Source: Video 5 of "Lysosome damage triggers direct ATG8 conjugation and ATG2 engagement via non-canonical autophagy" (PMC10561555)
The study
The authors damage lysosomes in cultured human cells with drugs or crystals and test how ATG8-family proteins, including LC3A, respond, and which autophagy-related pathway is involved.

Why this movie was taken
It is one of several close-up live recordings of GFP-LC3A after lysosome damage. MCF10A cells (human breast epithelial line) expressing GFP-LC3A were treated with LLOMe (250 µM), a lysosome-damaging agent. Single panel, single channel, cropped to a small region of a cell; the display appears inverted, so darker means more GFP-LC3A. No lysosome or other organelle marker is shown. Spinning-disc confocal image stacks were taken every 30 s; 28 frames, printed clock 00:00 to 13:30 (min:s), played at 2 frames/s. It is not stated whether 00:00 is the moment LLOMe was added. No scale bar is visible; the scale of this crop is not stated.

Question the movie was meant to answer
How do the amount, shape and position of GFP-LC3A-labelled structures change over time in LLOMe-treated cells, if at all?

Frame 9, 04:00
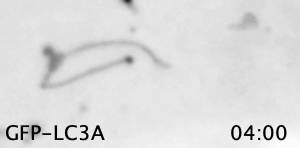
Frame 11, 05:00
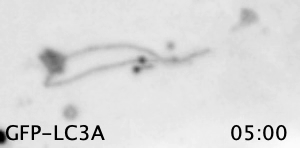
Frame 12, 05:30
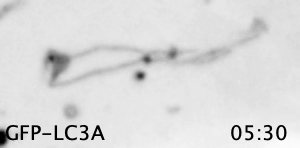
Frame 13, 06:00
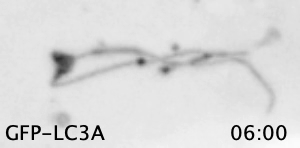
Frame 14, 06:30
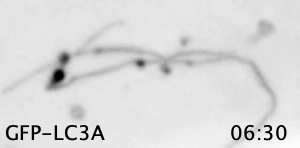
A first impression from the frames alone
Tubule loss stops at long-lived LC3A foci, as if they mark scission or retraction-stop sites. The focus on the lower arm appears at 03:30, when the arm beyond it is lost, and stays in nearly the same place through most of the remodelling until 08:00. It shifts slightly toward the root at 08:30. At 09:00 the strand joining it to the crossing is gone and the focus is again the arm's end. A second focus, on the distal strand, holds its place from about 07:30. When the bent tubule vanishes at 09:30, the remaining strand ends at or beside that position. In the last two cases the focus was there before the loss, so it is not simply recoil of a freshly cut end. Inference: the foci could be membrane domains, docked vesicles or organelle contacts that localise fission or block retraction. The notes treat each loss separately and do not link the pattern. The movie has only two or three cases, sampled every 30 s, so chance is possible.

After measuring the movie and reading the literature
Tubule ends coincide with bright LC3A dots
When thin LC3A-coated tubules in lysosome-damaged cells lost part of their length, the remaining piece ended at a bright dot that was already there and stayed put in 3 of 8 measured losses, so the dots are not shown to mark where tubules are cut.

The tests that would show LC3A dots direct tubule cutting (a scission or ER marker, second-scale imaging, a blinded census of breaks) cannot be run on these movies. What can be counted does not favour the claim: in 3 of 8 measured losses the surviving tubule ended at a dot that was already there and stayed put.

Lysosomes injured by LLOMe grow thin GFP-LC3A tubules that extend, shorten and break within minutes. Dot A on the lower arm lasts from 03:30 to 09:00 and dot B on the distal strand from about 07:00 to 09:30. Both stand well above the tubule, and part of their sliding is shared motion. At 09:00 the arm is cut just beyond A, and at 09:30 the strand beyond B is gone. These two observations are confirmed.

The first reader's first case is not. At 03:00 the arm is smooth where A will be; the dot appears with the loss. A retracting tip could gather such a bulb, but the dot and arm together gain more than twice the lost signal, so that account is incomplete. A third dot ends another shortening strand but moves inward, like a tip. When the arm detaches at A, it also detaches at its other end, where the fragment has no dot, although a dot had been about 8 pixels away. B gains no signal when a bright tubule vanishes beyond it. That speaks against retraction onto B and leaves detachment there possible.

By chance, a break would fall within five pixels of the named dot in 8-10% of cases, and of any dot in about 24%. The events were selected, so this is weak evidence.

Video 3 has one repeat and one counterexample, whose new end bulb travels. In Video 6 a tubule breaks into several pieces; one gap lies beside its base dot, others along a smooth stretch. In Video 4 the dot is the body that roots tubules on both sides.

My reading, inferred, is a mixture of tip bulbs and small bodies or junctions. It is about 60% likely. Against it, A and B precede their losses and A persists for minutes.

The paper reports scission of these tubules and prints this stretch as Fig. 2 G iii, without discussing where breaks fall. Pre-marked fission sites are known through ER-associated actin, and damaged-lysosome tubules are known to retract and divide. Only the unproven link to prior LC3A dots would be new, at about 8%.

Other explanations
1. Foci localise scission, for example membrane domains or ER/actin contacts (about 12%). For: 3 of 8 losses, B not absorbing the lost tubule, the proximal break about 8 px from a dot, one V6 gap beside the base dot. Against: 5 of 8, other V6 gaps on a smooth stretch, chance level of 8-25% per event, no marker. 2. Foci block retraction without being the cut site (about 8%). For: A and B hold position. Against: lost signal does not pile up at B; C moves. 3. Separate vesicles or crossing tubules overlapping in projection, so that the strand was never continuous with the arm (about 15%). For: projected stacks, many mobile puncta, crossing strands. Against: A and B stay on the line for minutes. 4. Display or encoding artefact (about 3%). Against: foci far above background, every consecutive frame pair differs.

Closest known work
Nearest opened: PMC10561555 (source): same movie, scission of LC3A tubules reported. Left as new: only the unproven link between break position and prior foci (3 of 8). PMC12459091 (opened, passages): LRRK2-driven tubules on LLOMe-damaged lysosomes extend, retract and undergo fission; different markers and later times, no prior dots as stops in the passages read. PMC11245118 (opened, passages): ER-associated actin accumulates at lysosomal fission sites before division; the known form of a pre-marked cut site, but not LC3A and not these tubules. PMC9274145 (opened, only its abstract passage returned): ER contact and confined actin define endosome bud fission. PMC5576516 (opened, no matching passages; abstract from search): friction-driven scission of scaffolded tubes. PMC5412567 (not opened, abstract): ER contact, spastin and IST1 in endosomal tubule fission. Bhattacharya 2023 (TBC1D15/DNM2): seen only as cited. No paper found reporting LC3A foci predicting tubule breaks, within a limited open-access search.

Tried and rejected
Tests needed and their outcome. (1) Focus precedes the loss: fails for loss 1, passes for 2 distal and 3. (2) Focus stays fixed: passes for A and B after allowing for shared motion, fails for C and the V3 B bulb. (3) Excess over chance: 8-25% per event, selected events, so not established. (4) Scission versus retraction: no pile-up at B favours detachment there or retraction elsewhere; loss 1 signal balance does not close. (5) Repeat elsewhere: V3 one for, one against; V6 against as a whole; V4 uninformative. Could not be run: ER, dynamin or LAMP1 on these foci; faster imaging; blinded census. V1 and V2 not opened; V3 only two regions examined, chosen because tubules were visible. Correction: my first version called the V3 B precursor peak non-matching; it lies about 3 px away but at tubule brightness.

